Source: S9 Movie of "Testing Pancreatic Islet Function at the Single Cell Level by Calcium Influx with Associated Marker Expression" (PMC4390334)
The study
The authors image calcium in whole, undispersed pancreatic islets from mice and human donors during repeated glucose challenges, then fix and stain the same islets for endocrine markers to relate each cell's calcium trace to its identity.

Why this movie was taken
It is the human example, islets from a non-diabetic donor, plated in a well and loaded with the calcium dye Fluo-4 AM (green, brighter when calcium rises; it reaches only the outer one or two cell layers). Single panel, AxioZoom V16, 70X setting. By the methods, 18 images about 17 s apart per 5 min step, 126 in all: 2.5, 15, 2.5, 15, 2.5, 15 mM glucose, then 30 mM KCl in low glucose. Steps should change every 18 frames, with unfilmed gaps for solution changes. No clock, step labels or scale bar are printed.

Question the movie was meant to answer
Does calcium change in human islets and their individual cells across the solution changes, and how do cells compare with each other?

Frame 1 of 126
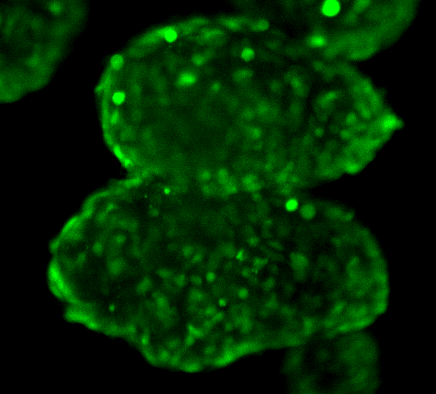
These are intact human islets, two filling most of the view and pressed against each other, with parts of three neighbours. Each is a micro-organ of insulin-secreting beta cells, glucagon-secreting alpha cells and somatostatin-secreting delta cells, which in human islets are known to be intermingled. In a beta cell, glucose metabolism raises ATP, which closes KATP channels. The membrane then depolarises, voltage-gated channels admit calcium, and calcium triggers insulin release. Alpha cells tend to be active when glucose is low. The repeated glucose steps will test whether each cell's response is reversible and repeatable. The final KCl step depolarises the membrane directly, showing which cells can still admit calcium without the metabolic steps.

By the protocol the islets are now in 2.5 mM glucose, where most beta cells should be hyperpolarised and quiet. Dim Fluo-4 across most of the interior fits that, with scattered brighter cells and a brighter rim. One frame cannot separate calcium from dye content, though, and the rim probably loaded more dye. The few intensely bright, round bodies may be damaged cells with high calcium, while some moderately bright cells could be active alpha cells. Only changes from this baseline will tell.

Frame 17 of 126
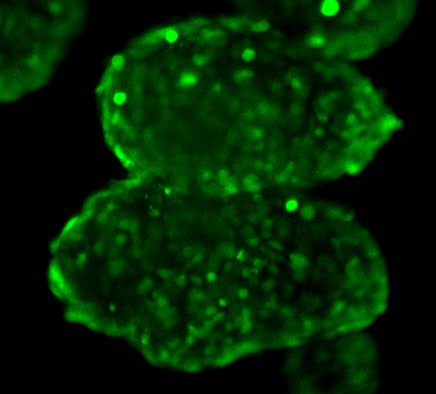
The islets hold a low-glucose level with no coordinated calcium rise, which supports the reading that most beta cells are quiet: at 2.5 mM glucose their KATP channels should stay open and keep the membrane too negative for voltage-gated calcium entry. The evidence is shorter than it looks, because frames 11–17 are the same images as frames 3–9 shown again, so only about two and a half minutes are distinct.

Within those images the upper islet's blunt interior stays level, while Fluo-4 in the lower islet and in the partial neighbour near the upper islet's tapered half slides down by about a tenth. That looks more like calcium still settling, or dye loss, than a steady resting baseline.

Single cells act alone. One near the tapered end flashes to more than twice its resting signal in frame 5, drops in frame 6 and flashes again in frame 7, while a round neighbour a cell or so away peaks in frame 6. Such alternating spikes in fixed cells are real calcium activity, possibly from alpha cells. Identity needs the staining.

The intensely bright round bodies stay bright throughout, which fits damaged or dye-overloaded cells.

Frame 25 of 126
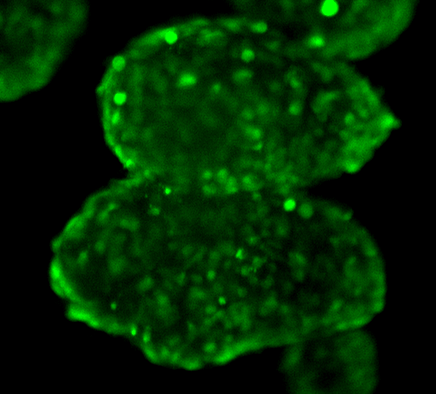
The islets have probably entered the first 15 mM glucose step, and their calcium falls before it rises region by region. In frame 19, the first after the scheduled switch, both large islets and their rims are already dimmer, by about 8–20%, and they drift slightly lower to about frame 22. The lower islet's outer end and middle then jump in frame 23, the upper islet's tapered end follows in frame 24, and its blunt half and all three partial neighbours rise in frame 25, about 100 s after frame 19. In beta cells, new ATP is known first to drive calcium into the ER through SERCA pumps, then to close KATP channels and open the way to calcium entry; that would fit the dip and delay. In mouse pancreas slices the first beta cells responded at a median of 93 s, others tens of seconds later (PMC3554663).

The dip is the weaker evidence: it comes across the unfilmed solution change, with tissue movement and refocusing, and the rim dims too. The rise is stronger, because outlines and cell detail stay in place from frame 19 on while separate regions brighten at different times. A small bright spot appears at the lower islet's edge with the switch and stays steady, unlike a calcium pulse.

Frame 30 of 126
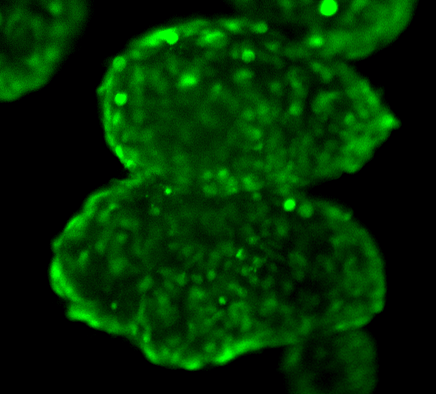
The islets extend their glucose response, and two of the partial neighbours now pulse. About two and a half minutes into the scheduled 15 mM step, calcium in the upper islet's blunt half climbs in steps, at frame 25 and again at frame 28, to nearly 40% above its earlier trough. The lower islet keeps climbing too, by almost a fifth between frames 25 and 30 in its outer end and middle. Sustained KATP closure and calcium entry in beta cells would fit this climb.

The partial islet beneath the lower one brightens as a whole in frames 25, 28 and 30 and falls in between, with its outline and cells fixed. The partial islet beside the upper islet's tapered half pulses in the same frames, while the lower islet does not follow, so neither focus nor lamp flicker explains it. Synchronised oscillations riding on the glucose plateau are known in mouse beta cells, which gap junctions couple. Images 17 s apart undersample such pulses, so their true rate is unknown, and the shared timing of two separate islets may be chance.

A few cells near the tapered end dim. The small spot at the lower islet's edge fades over frames 27–30 while its surroundings stay sharp, so it probably left or lost dye on its own.

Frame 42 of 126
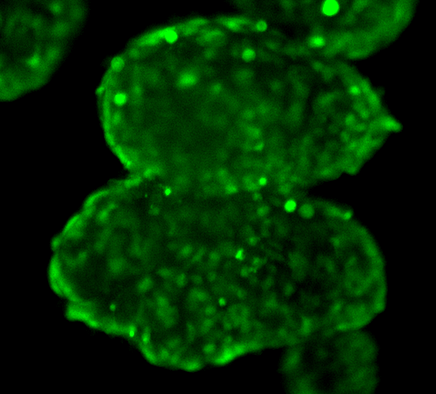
The glucose response peaks, then runs down in every islet as the bath is scheduled to return to 2.5 mM. Calcium in the upper islet's blunt half climbs to frame 35, about 50% above its trough at the start of the step, and the lower islet's outer end reaches almost twice its trough. One central upper-islet cell brightens further over frames 34–36. The partial islet beneath pulses in frame 32 and most strongly in frame 35, so at least one islet is oscillating as a coupled whole.

Across the unfilmed solution change the tissue becomes about 1% broader, the central cell is dimmer, and the lower islet and junction are at first brighter, so frame 37 itself cannot be read as a response. After it the fall is smooth and general: by frame 42 the blunt half loses about a tenth, the lower islet's outer end and the partial islets about a fifth, and no islet pulses. Falling ATP would reopen KATP channels, repolarise beta cells and stop spiking, while pumps and exchangers clear calcium over a minute or two. Focus is a poor explanation for that decline, because cell outlines stay in place.

Small bright spots appear at the junction, near the tapered end and on the lower islet's edge with the solution change. The brightest stays saturated to frame 42, more like a damaged body than a spiking cell.

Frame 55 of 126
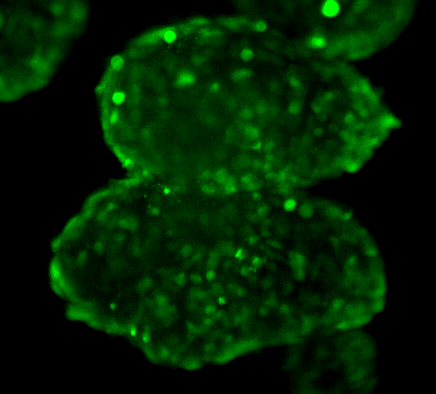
The islets finish settling in low glucose: calcium keeps falling after frame 42, fastest in the lower islet and the partial neighbours, and flattens by about frame 50. The lower islet's outer end loses almost a fifth more, while the upper islet's blunt half drops only about 4%. No islet pulses. This slow tail, as expected when KATP channels reopen and pumps clear calcium, supports a real glucose response being reversed.

Individual cells still change alone: a patch in the middle of the lower islet brightens gradually from about frame 47. The saturated body at the junction goes from full brightness in frame 43 to the level of its surroundings in frame 44. A calcium pulse could end quickly, but seven images at full brightness followed by complete loss fits a damaged body leaving or releasing its dye better.

Frame 55, which should open the second 15 mM step, is not new evidence: it is the same recorded image as frame 19, with the same dimmed rims and sharpened junction cells. Its landmarks, including the spot at the lower islet's edge, carry on well from frame 54, whereas that spot had faded by frame 36 and was bright again in frame 37. The recording therefore probably belongs here, and its first showing may be the copy.

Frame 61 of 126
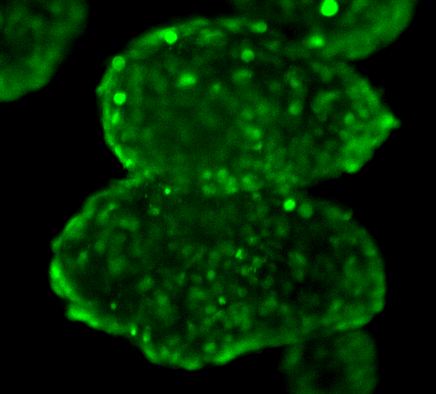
Calcium rises again on screen, about 100 s after the first image of the scheduled second 15 mM step, but frames 55–61 are the same recordings as frames 19–25. They therefore show the earlier response a second time and cannot show that the islets respond twice.

Seen again, the sequence is clear. Both large islets stay low to frame 58. The lower islet's outer end and middle jump in frame 59, including a deeper cell that was barely visible, the upper islet's tapered end follows in frame 60, and the blunt half and all three partial islets rise in frame 61. A metabolic delay before KATP closure and calcium entry would fit this. The staggered onset suggests groups of beta cells crossing threshold separately, rather than one wave through all five islets.

Not every cell joins in: several in the middle of the lower islet stay level or dim, perhaps non-beta cells or weakly responding beta cells. Outlines hold still through the rise, so refocusing is a poor explanation for it.

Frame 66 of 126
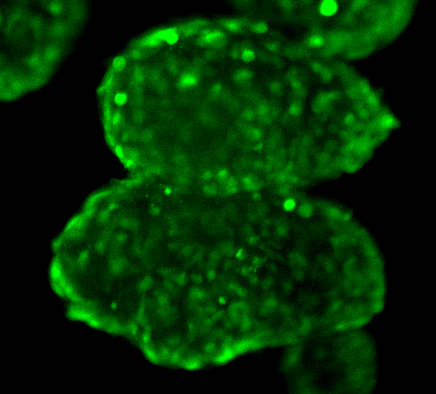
The upper islet's regional rise continues, yet frames 61–66 repeat the recordings of frames 25–30, so the identical delay and the identical region are not a second response by its beta cells.

The images do confirm how that one response is built. Calcium in the blunt half steps up again in frame 64, as does a cell beneath the capsule next to a very bright round body, and the islet beyond that half brightens. The lower islet climbs as well, by almost a fifth in its outer end and middle between frames 61 and 66, while some cells toward its inner side dim. The partial islet beneath pulses as a whole in frames 61, 64 and 66, as does the one beside the tapered half. Synchronised pulses imply that coupled beta cells in these islets fire together, with pumps clearing calcium in between.

The spot at the lower islet's edge fades over frames 63–66 while neighbouring detail stays sharp. It is a local loss, and gives no support to a general focal shift.

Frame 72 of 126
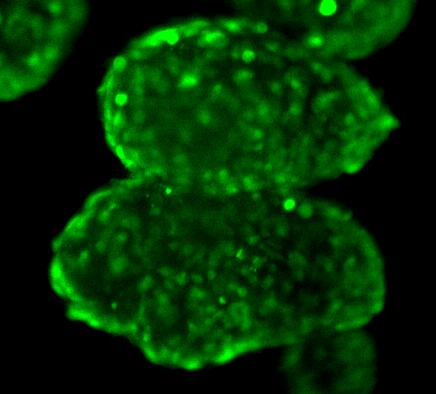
The islets reach the top of this glucose response, in images already shown as frames 30–36, so the central cell that brightens late is the same event seen twice, with no evidence of a repeatable slow response.

The top is a climb with pulses more than a level plateau. Calcium in the upper islet's blunt half rises a further tenth between frames 66 and 71, then eases slightly. The lower islet's outer end peaks in frame 70. The central cell, barely distinct at frame 66, brightens over frames 69–72, perhaps a beta cell reaching threshold late, although its identity needs the staining.

The partial islet beneath brightens as a whole in frame 68 and more strongly in frame 71, and its counterpart beside the tapered half in frames 68 and 70. Brief pulses that fill each small islet fit electrically coupled beta cells. The two large islets show no clear pulse of their own, but at 17 s per image fast oscillations could be missed or averaged. Round bodies keep their shape throughout, which argues against focus.

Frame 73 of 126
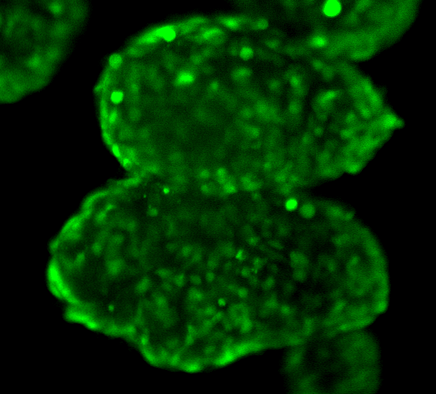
The upper islet is probably starting to lose its glucose-driven calcium rise, as the bath should just have returned to 2.5 mM. The central cell that brightened late in 15 mM glucose has almost vanished into its surroundings, and the blunt interior is about a tenth dimmer. Reopening KATP channels would repolarise beta cells and stop calcium entry while pumps clear calcium. The lower islet has barely fallen, a brighter neighbour nearer the capsule stays bright, and junction cells largely hold their signal.

The comparison with frame 72 is insecure. The preceding challenge images also stand before the first return at frame 37, so at most one of the two returns can really follow them. Both large islets also look about 2% broader here, while the separate islet beyond the blunt half barely moves, so simple magnification does not explain it. Compression, a new focal plane, slight swelling or a break in the order of recordings could. Only a continuing fall within this step can show recovery.

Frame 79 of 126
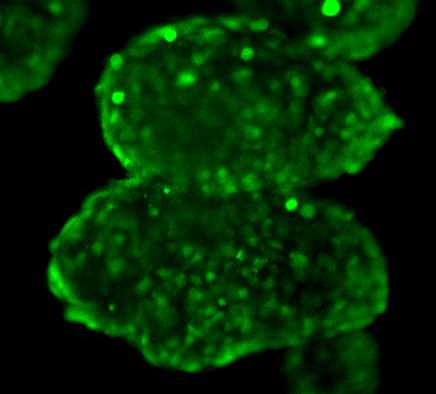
The islets settle toward a low-glucose calcium level together, about two minutes into the scheduled third 2.5 mM step. The upper islet's blunt interior loses about a tenth between frames 73 and 79, and the lower islet's outer end and the three partial islets about 15%. No islet pulses, and the central cell does not return. With KATP channels open again, beta cells would stay repolarised while pumps and exchangers clear calcium; a smooth decline lasting minutes suggests slow metabolic run-down as well as removal. These images are new, so they give a second view of calcium falling in low glucose.

The fall is uneven. The lower islet's outer end holds to frame 76, then drops by about a tenth in one image. One cell in its middle brightens while neighbours fade, and in the upper islet a cell beside the persistently bright one near the capsule stands out more. These could be non-beta cells active at low glucose. Clusters along the junction change least.

The outlines draw in by only about 0.4%, too little for refocusing to explain the general fall.

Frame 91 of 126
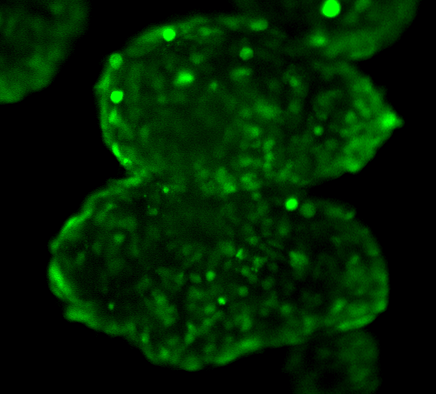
The islets level off in low glucose to about frame 90, with no pulse or regional rise, as expected if beta-cell KATP channels stay open. Frames 81–90 are also the images that opened the movie as frames 1–10. They continue the decline from frame 80 without a break, so they belong here, and the opening step was not an independent baseline.

Single cells still act. A cell near the upper islet's tapered end flashes in frames 85 and 87 and dips between them, fading by frame 90, while its round neighbour peaks in frame 86. Both stay in place, so these are convincing calcium spikes, perhaps from alpha cells: in mouse islets most alpha cells were seen oscillating at low glucose (PMC3471958). By contrast, a patch at the junction beside a very bright round body loses half its signal in frame 87 and does not recover, probably a cell detaching or losing its dye.

Frame 91 should open the third 15 mM step. Both large islets and their rims dim by about a tenth, while a column of upper-islet cells near the junction becomes clearer. ER calcium uptake could contribute, but the tissue also shifted, so refocusing is at least as likely. A delayed rise would be stronger evidence.

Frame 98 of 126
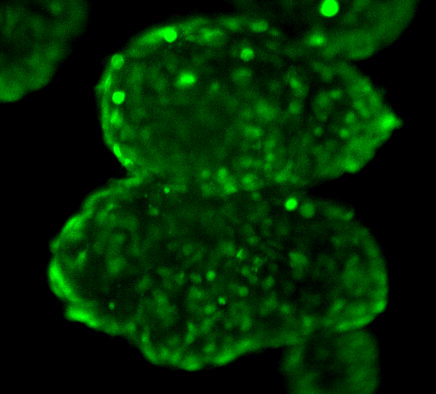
The islets respond to 15 mM glucose in new images, about two minutes into the scheduled third step, so this is the movie's second independent challenge. Calcium stays low to frame 92. The lower islet's outer end then jumps by nearly a fifth in frame 93, rises again in frames 95–96, and its middle joins by frame 96. The partial islet beneath first pulses in frame 96, and the upper islet's blunt half and tapered end rise over frames 97–98. In the earlier challenge too, the outer end led and the blunt half came last among the large islets, as expected if beta cells must metabolise glucose before KATP channels close and local groups differ in sensitivity or glucose access.

The partial islet beneath flashes as a whole in frame 96, falls in frame 97 and flashes higher in frame 98. Its outline and cells stay fixed, so this is an oscillation, probably of coupled beta cells.

Cells still differ: one outer-end cell blurs into its brighter neighbours while nearby clusters gain signal, and in the upper islet's tapered end one cell emerges as another dims. Islet width is steady from frame 91, so refocusing is a weak explanation.

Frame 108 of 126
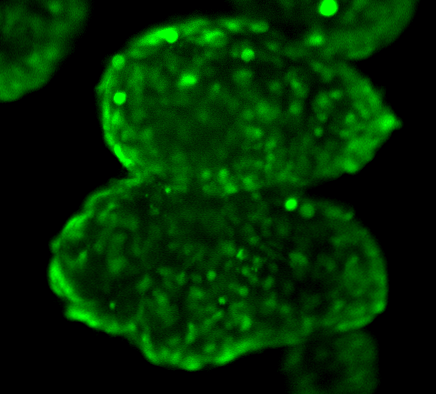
The islets sustain their glucose response to the end of the scheduled third 15 mM step, with pulses superimposed. The upper islet's blunt half holds about 30% above its trough from frame 102 and rises again in frame 108. The lower islet's outer end stays about 50–60% above its trough. Beta cells with closed KATP channels would hold this by balancing calcium entry against extrusion. The gains are smaller than the peak of the earlier challenge.

The lower islet now pulses: most of its outer end and middle brighten together in frame 103 and fall back in frame 104. The partial islet beneath flashes in frames 101 and 103, then quietens with its signal only moderately raised, so its brightening at frame 98 was one pulse in a train. The upper islet does not share the frame 103 pulse; separate islets keep their own rhythm. Pulses filling an islet fit electrical coupling among beta cells, and 17 s sampling sees only some of them.

The two main delays resemble those of the earlier challenge, and no regional rise occurred at low glucose, so a repeatable glucose response is well supported.

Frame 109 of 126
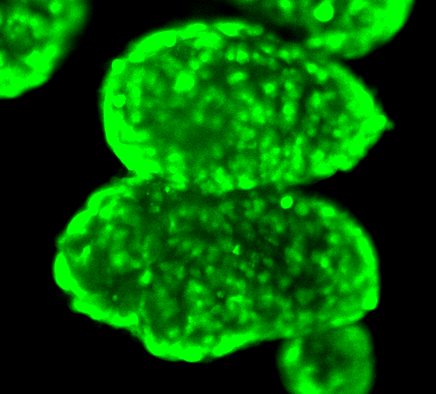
The islets now admit calcium almost everywhere, by far the largest response of the movie, as the scheduled 30 mM KCl step opens. High external potassium should shift its equilibrium potential to roughly -40 mV, depolarising cells even with KATP channels open in low glucose, so voltage-gated calcium channels open without metabolic delay. Fluo-4 at least doubles in most of both large islets and rises about fourfold in the partial islet beneath, and many previously faint cells appear, including one beside the lower islet's cleft. The rise was already under way after the unfilmed gap, so its onset cannot be timed.

A small bright body in the lower islet dims instead, and others change little, which argues against an exposure change. About a tenth of the islet area now saturates, mostly the rim, so the rim contains responsive cells and its gain is a minimum. Alpha and delta cells also carry these channels, so the response does not identify beta cells.

The upper islet is about 2.5% narrower and the lower about 4.5%. Cells on both flanks move inward while the separate islet beyond the blunt half barely moves, so simple magnification is unlikely. Osmotic shrinkage if KCl was added on top, or refocusing, could explain it.

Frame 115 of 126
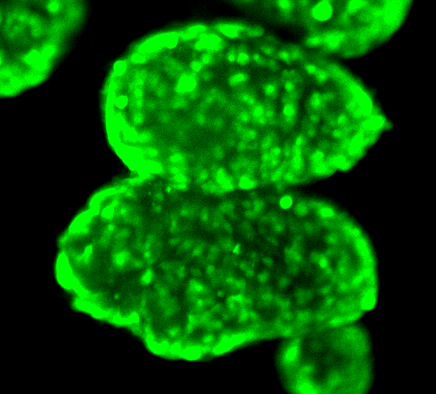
The islets are easing down from their KCl calcium peak while staying well above their glucose-step levels, about 1.7 minutes into the scheduled depolarisation. Fluo-4 falls gradually in both large islets and their partial neighbours, most visibly along the rims and in the fainter interior cells, but the same cells remain brightest. Steady depolarisation is known to inactivate many voltage-gated calcium channels, while plasma-membrane pumps, sodium-calcium exchange and SERCA remove calcium. Together these could turn an initial surge into a lower plateau maintained by the channels that stay open.

The shared decline, with no cells pulsing, fits a clamped membrane potential that overrides the local differences seen with glucose. Saturated rim areas and round bodies cannot show how much calcium they lost, so cells cannot be ranked there.

The large islets also narrow by roughly another 1%. Continued osmotic shrinkage is possible, but a slow focal change or dye bleaching could contribute to the dimming.

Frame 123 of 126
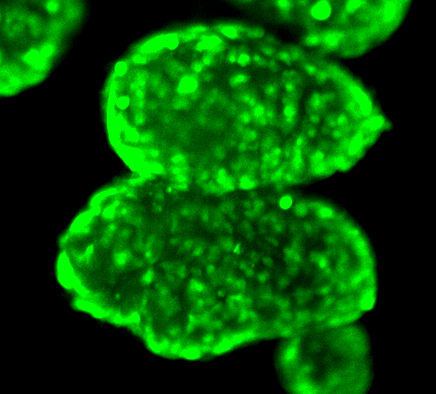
The islets stay depolarised and continue the slow slide toward a lower calcium plateau, about four minutes into the scheduled KCl step. Fluo-4 has fallen about 12% overall since the step began, least in the upper islet's blunt half and most, by nearly a quarter, in the partial islets beneath and beside the tapered half. Parts of the rims that were saturated, especially along the lower islet's far side and toward the upper islet's tapered end, now fall below saturation. Most tissue still stays clearly above its glucose-step levels, so calcium entry probably persists through channels that have not inactivated, nearly balanced by extrusion and ER uptake.

The cells decline together, with no oscillation or new responder, in contrast to the pulses seen in high glucose: a clamped membrane cannot repolarise between bursts. Bleaching alone is a weak explanation, because late in low glucose the upper islet's blunt half held within about 2% over two and a half minutes, while other regions did drift down by up to a tenth.

Both large islets draw in slightly, by under 1%, so shrinkage or refocusing is slowing but may add to the dimming. The KCl response shows capacity for calcium entry, not cell identity.

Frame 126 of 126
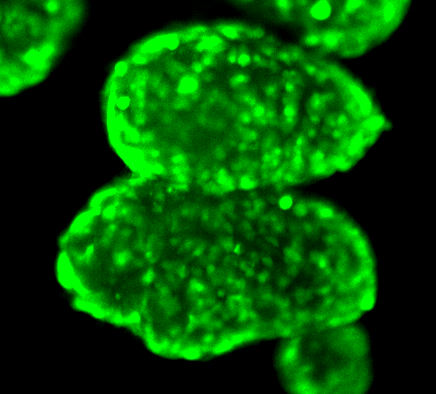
The islets end the movie still depolarised, with calcium falling slowly toward a plateau: over these last 50 seconds or so Fluo-4 slips by about 2%, and no cell pulses or newly responds. Calcium entry through the channels that have not inactivated is probably almost balanced by pumps and exchangers. The outlines barely move, so any shrinkage has nearly stopped. No potassium washout was filmed, so recovery from KCl remains untested.

Across the movie, calcium does change with the solutions. KCl gave a large, shared and steady rise. The 15 mM glucose steps gave smaller, delayed rises in all five islets, staggered by region, with pulses in several islets that disappeared in low glucose. Many cells can therefore admit calcium yet responded weakly to glucose, as expected for non-beta cells or for beta cells with weak metabolic coupling. The movie holds only two distinct glucose challenges, because the first and second scheduled steps show the same images, and its opening low-glucose step is reused from the third. Only the staining can assign cell types.

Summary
Beta cells convert glucose into calcium entry: ATP closes KATP channels, the membrane depolarises and voltage-gated channels open. The movie shows this, but not all of its steps are separate recordings. Frames 55–72 (second 15 mM step) are the same images as frames 19–36 (first). Frames 1–10 are the same as frames 81–90, and frames 11–18 repeat frames 3–10. There are thus two distinct 15 mM challenges (frames 19–36, shown again as 55–72, and 91–108), two distinct low-glucose steps (37–54 and 73–90) and no independent opening baseline.

In both challenges the islets dimmed across the solution change, then rose region by region about half a minute to two minutes after the first filmed image. All five islets took part, and pulses filled the partial islet beneath, its counterpart beside the tapered half and, once, most of the lower islet. At their peak in the first shown challenge the upper islet's blunt half stood about 50% above its trough and the lower islet's outer end almost 90%; the last challenge ended at about 30% and 60%. In low glucose calcium declined smoothly over minutes and the islet-wide pulses stopped, while a few single cells still spiked.

At about 30 minutes of filmed time, 30 mM KCl raised calcium in all five islets at once, at least doubling Fluo-4 in most regions, by depolarising cells directly. The signal then fell about 14% without pulses, probably as channels inactivated and pumps cleared calcium. It was still high at the end, when the upper islet was about 4% and the lower about 6% narrower than before KCl.

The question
Calcium clearly changes with the solutions. KCl is plainest: frame 108 against 109, still evident at 126. Glucose also acts: rises at frames 23–35 and 93–108, with declines at 37–50 and 73–85. Outlines stay nearly fixed within these steps while separate regions and islets rise or pulse at different times, so refocusing does not explain them. It does cloud the dips and other jumps at the solution changes themselves.

Repeatability rests on two challenges, not three, and falls after each cannot both be tied to the challenge shown before them. Landmarks suggest that the copied challenge belongs in the second position. The mouse movies S6 and S7 also reuse a low-glucose step, so these are probably display substitutions; the published traces should be checked against raw data.

Cells differ in size, timing and rhythm of response. Many barely change with glucose yet brighten in KCl, some spike alone in low glucose, and a central cell rose late in the first challenge without a comparable rise in the last. Saturation prevents ranking the brightest cells in KCl, and identities need the matched staining.

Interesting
1. The partial islet beneath the lower one flashes as a whole for single images in 15 mM glucose (frames 25, 28, 30, 32, 35; 96, 98, 101, 103), never in low glucose or KCl. Confidence is high that these are calcium oscillations, probably of coupled beta cells. Their rate is unknown at 17 s sampling. Image at one frame per second or faster and block gap junctions.

2. The lower islet's outer end leads in both distinct challenges (frames 23 and 93), and the upper islet's blunt half comes later (25 and 97–98). Mouse slices show a similar delay and spread (PMC3554663). Metabolic differences or glucose access could explain it. Confidence is moderate with two challenges; reverse the flow and image in three dimensions.

3. Two neighbouring cells near the tapered end spike in turn in low glucose (frames 85, 86 and 87, shown also as 5, 6 and 7). Confidence in the spikes is high, but alpha identity is a guess. Test with faster imaging, adrenaline and glucagon staining.

4. The large islets narrow abruptly with KCl, then slightly more. If KCl was added without removing NaCl, the extra osmolarity could draw out water, and the size is plausible. I am confident of the narrowing, not its cause. Compare balanced KCl and mannitol, using z-stacks.

